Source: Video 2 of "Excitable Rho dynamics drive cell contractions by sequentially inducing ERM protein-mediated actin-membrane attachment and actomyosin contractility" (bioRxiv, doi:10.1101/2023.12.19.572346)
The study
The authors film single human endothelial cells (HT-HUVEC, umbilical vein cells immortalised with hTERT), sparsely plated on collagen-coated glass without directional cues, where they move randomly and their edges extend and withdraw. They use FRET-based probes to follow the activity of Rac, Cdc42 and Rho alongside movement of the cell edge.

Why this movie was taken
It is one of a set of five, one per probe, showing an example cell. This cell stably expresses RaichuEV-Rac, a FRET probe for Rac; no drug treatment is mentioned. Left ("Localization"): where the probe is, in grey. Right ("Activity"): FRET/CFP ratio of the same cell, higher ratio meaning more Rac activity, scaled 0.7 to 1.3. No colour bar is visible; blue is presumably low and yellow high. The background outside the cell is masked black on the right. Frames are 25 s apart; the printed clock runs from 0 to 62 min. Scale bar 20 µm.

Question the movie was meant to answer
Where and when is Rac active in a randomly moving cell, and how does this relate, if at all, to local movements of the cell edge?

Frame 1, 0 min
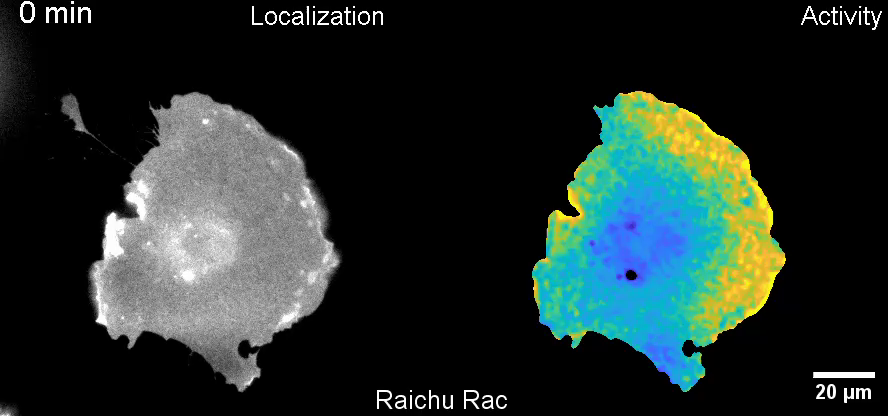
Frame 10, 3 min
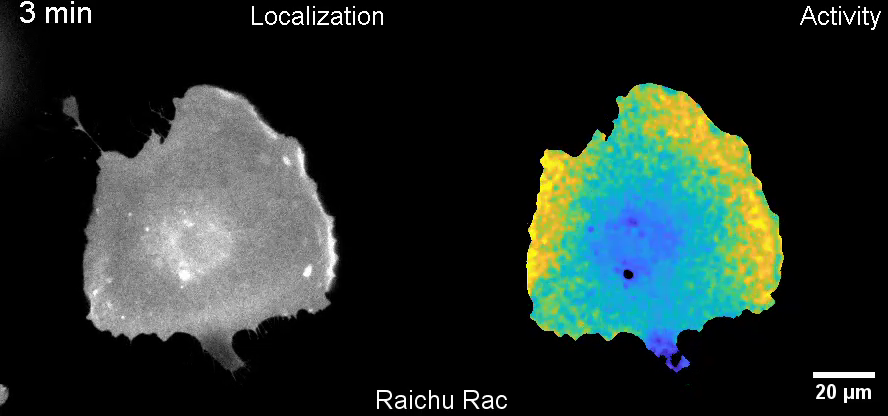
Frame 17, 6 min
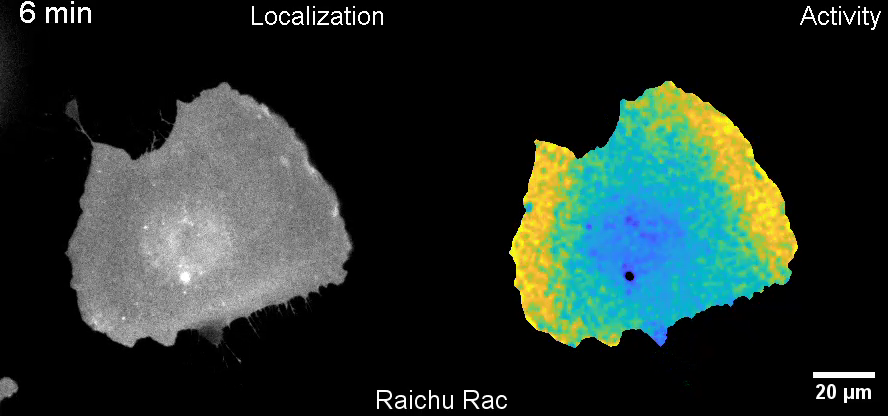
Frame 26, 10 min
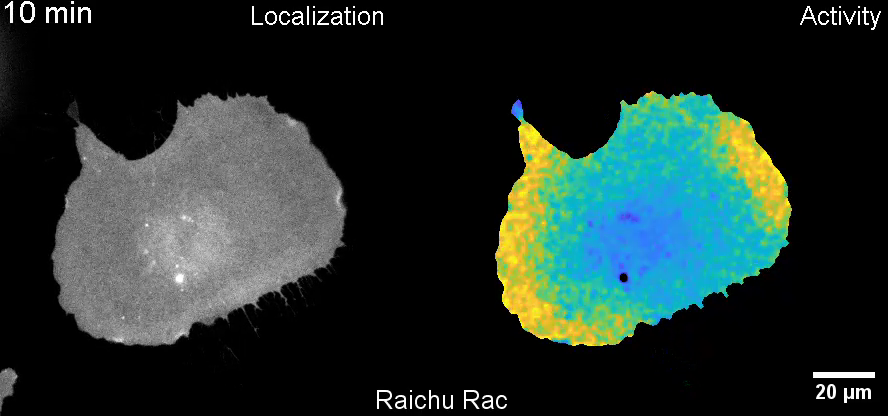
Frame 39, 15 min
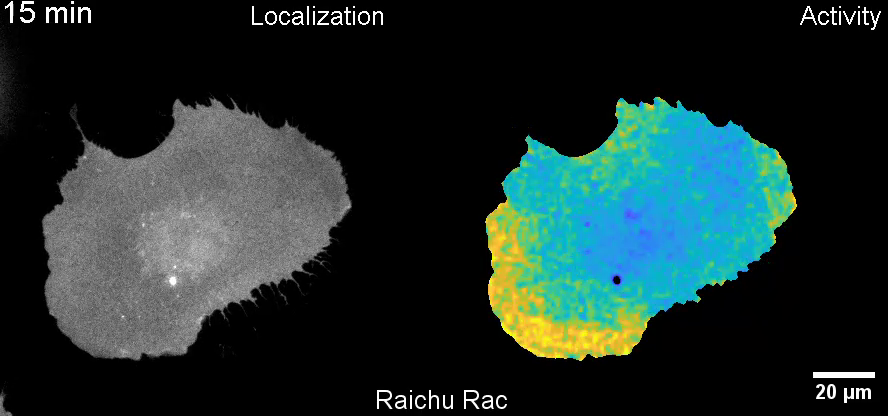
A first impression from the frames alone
Two roughly opposed Rac fronts may turn round the cell in the same rotational sense, with a second pass over the same margins. Seen: Rac passes from the notched side (3-10 min) to the tail side (15-22 min) and then the leading corner beside the former convex tip (26-40 min). A second series runs from the convex margin (0-14 min) to the lobe across the notch (17-34 min), the strand-side flank (36-50 min) and the tail-side margin again (52-62 min). The late tail-side band also widens toward the tail. Both series go round in the same sense. The notes describe one travelling front; a two-armed, handed rotation would be new. Some steps (convex front to lobe, strand flank to tail-side margin, leading corner to convex shoulder) look like fresh ignition or jumps. The strand-side band also spreads both ways. Inference: an excitable or wave-like Rac system with refractory zones, or chance in one cell.

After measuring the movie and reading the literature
One Rac front travels; the second does not
In this one endothelial cell a single band of Rac-driven protrusion creeps about halfway round the edge in 40 minutes, but the supposed opposite partner shrinks in place and later bands mostly light up in new places, so a two-armed, handed rotation is not shown.

The claim needs a long, many-cell test of handedness that cannot be run here: this is the only Rac movie, one cell for one hour. The test that can be run on the fronts themselves goes against two arms.

A randomly moving endothelial cell must keep choosing which part of its edge to push out. The first reader saw Rac, which drives protrusion, apparently circle the cell as two opposed fronts turning the same way. I rebuilt maps of edge activity and edge speed.

One front does travel. It goes from the left margin, past the bottom, to the lower right in about 40 min, counter-clockwise at 4.8 degrees per minute, whichever origin is used. Rac and protrusion move together (r = 0.74). At six thresholds exactly 1 of 3-6 Rac patches moves bodily: this one.

The second front does not. The right-hand band closes from both ends and dies near 70 degrees. The lobe said to continue it starts 70-80 degrees away, while the margin between becomes a Rac minimum. The left-flank band ignites near 270 degrees at 35 min, before the first band could have come round, spreads both ways, and goes off almost together. Tail and shoulder bands mostly widen both ways. The reader's own doubts about jumps were right.

Two results speak against my reading. The second activation of the left-to-bottom margin repeats the first in order, 34 to 45-58 min later; only 4.7% of direction-free surrogates show as clean a run. But I picked it after seeing it, and it joins two separate patches. The whole pattern's phase also drifts counter-clockwise, with p 0.04-0.14. That test is blunt: the plain Rho wave in Video 9 scores only 0.08. So its weak result is no evidence against rotation either.

Video 9's wave turns clockwise, opposite to this cell, though it is Rho and one cell. None of four other movies shows two arms; none reports Rac.

The paper's Fig. 2a(ii) seems to plot this very cell, diagonal band included; the passages found discuss waves only for Rho. Supp. Fig. 3 averages Rac over 29 retraction onsets and loses position. Single and double rotating Rac domains, in both directions, are published for Dictyostelium.

What is seen: one travelling Rac band in one cell. What is untested: excitability, refractory zones and any cause. What is left as new: a weak lead that a margin may be revisited in order.

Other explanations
1) Single front or slow cycle re-passing the same margin after about 34-58 min (about 0.14). For: onset order repeats, p 0.047. Against: the first band fades near 100 deg at about 40 min while the flank already fires near 270 deg at 35 min; gap near 210-220 deg between flank and tail bands; post hoc.
2) True two-armed CCW rotation seen intermittently (about 0.07). For: same-sense m1 and m2 drift. Against: second arm collapses, 70-80 deg jump, spread in both directions.
3) Origin or shape artefact, or rigid rotation of the cell (about 0.02 for the band). Against: same sense with three origins and tracked windows; the perinuclear spot wanders but does not circle.
4) Probe or display artefact (about 0.02). Against: activity matches edge motion measured from the outline; under 0.3% of pixels at the top of the scale.

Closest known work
Nearest: PMC11658709 (opened, word search). Dictyostelium active Rac1 forms rotating monopoles (14 of 26 ordered cells) and rotating dipoles (3 of 26), as well as oscillating and stationary ones, with clockwise/counter-clockwise switches and a period of about 3 min. Same: one or two Rac domains moving round the edge. Differs: amoeba, faster, repeated cycles. So a two-armed Rac rotation is not new in kind. What is left: a slow single Rac band in one human endothelial cell, already plotted by the authors, and a borderline ordered second pass.
PMC2581918 (opened): laterally propagating 'rotation' of pseudopodia in Dictyostelium; shape and F-actin, not Rac.
PMC11378911 (opened): published version of the source; Rho waves named, no Rac rotation in passages found.
PMC7380942 (opened): Rac1/RhoA waves between front and rear; passages found concern the long axis.
PMC10724141 (opened): Rac tightly coupled to protrusion in A431 cells; no circling in passages found.
PMC3914813 (not opened, abstract): protrusions travelling along the cell perimeter already observed.

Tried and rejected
Phase drift (m=1,2,3): large in degrees (m2 about -240) but marginal against surrogates, and m=3 drifts the other way in the angle frame; Video 9's visible wave also misses significance, so it neither proves nor refutes rotation. Co-rotating average: two humps (1.12, 1.13), no null, not used. Joint m1+m2 p: anti-conservative. Masking the main band leaves a hole of its shape. Thresholds of 1.09 or less merge lobe and flank into one patch with a false CCW centre slope (-1.9 to -2.6 deg/min); at 1.10 and above they split and stand nearly still. Edge-speed onsets of the second pass too sparse to time. Searches for rotating-lamellipodium papers did not return the titles sought, so none is cited; absence from print was not established.

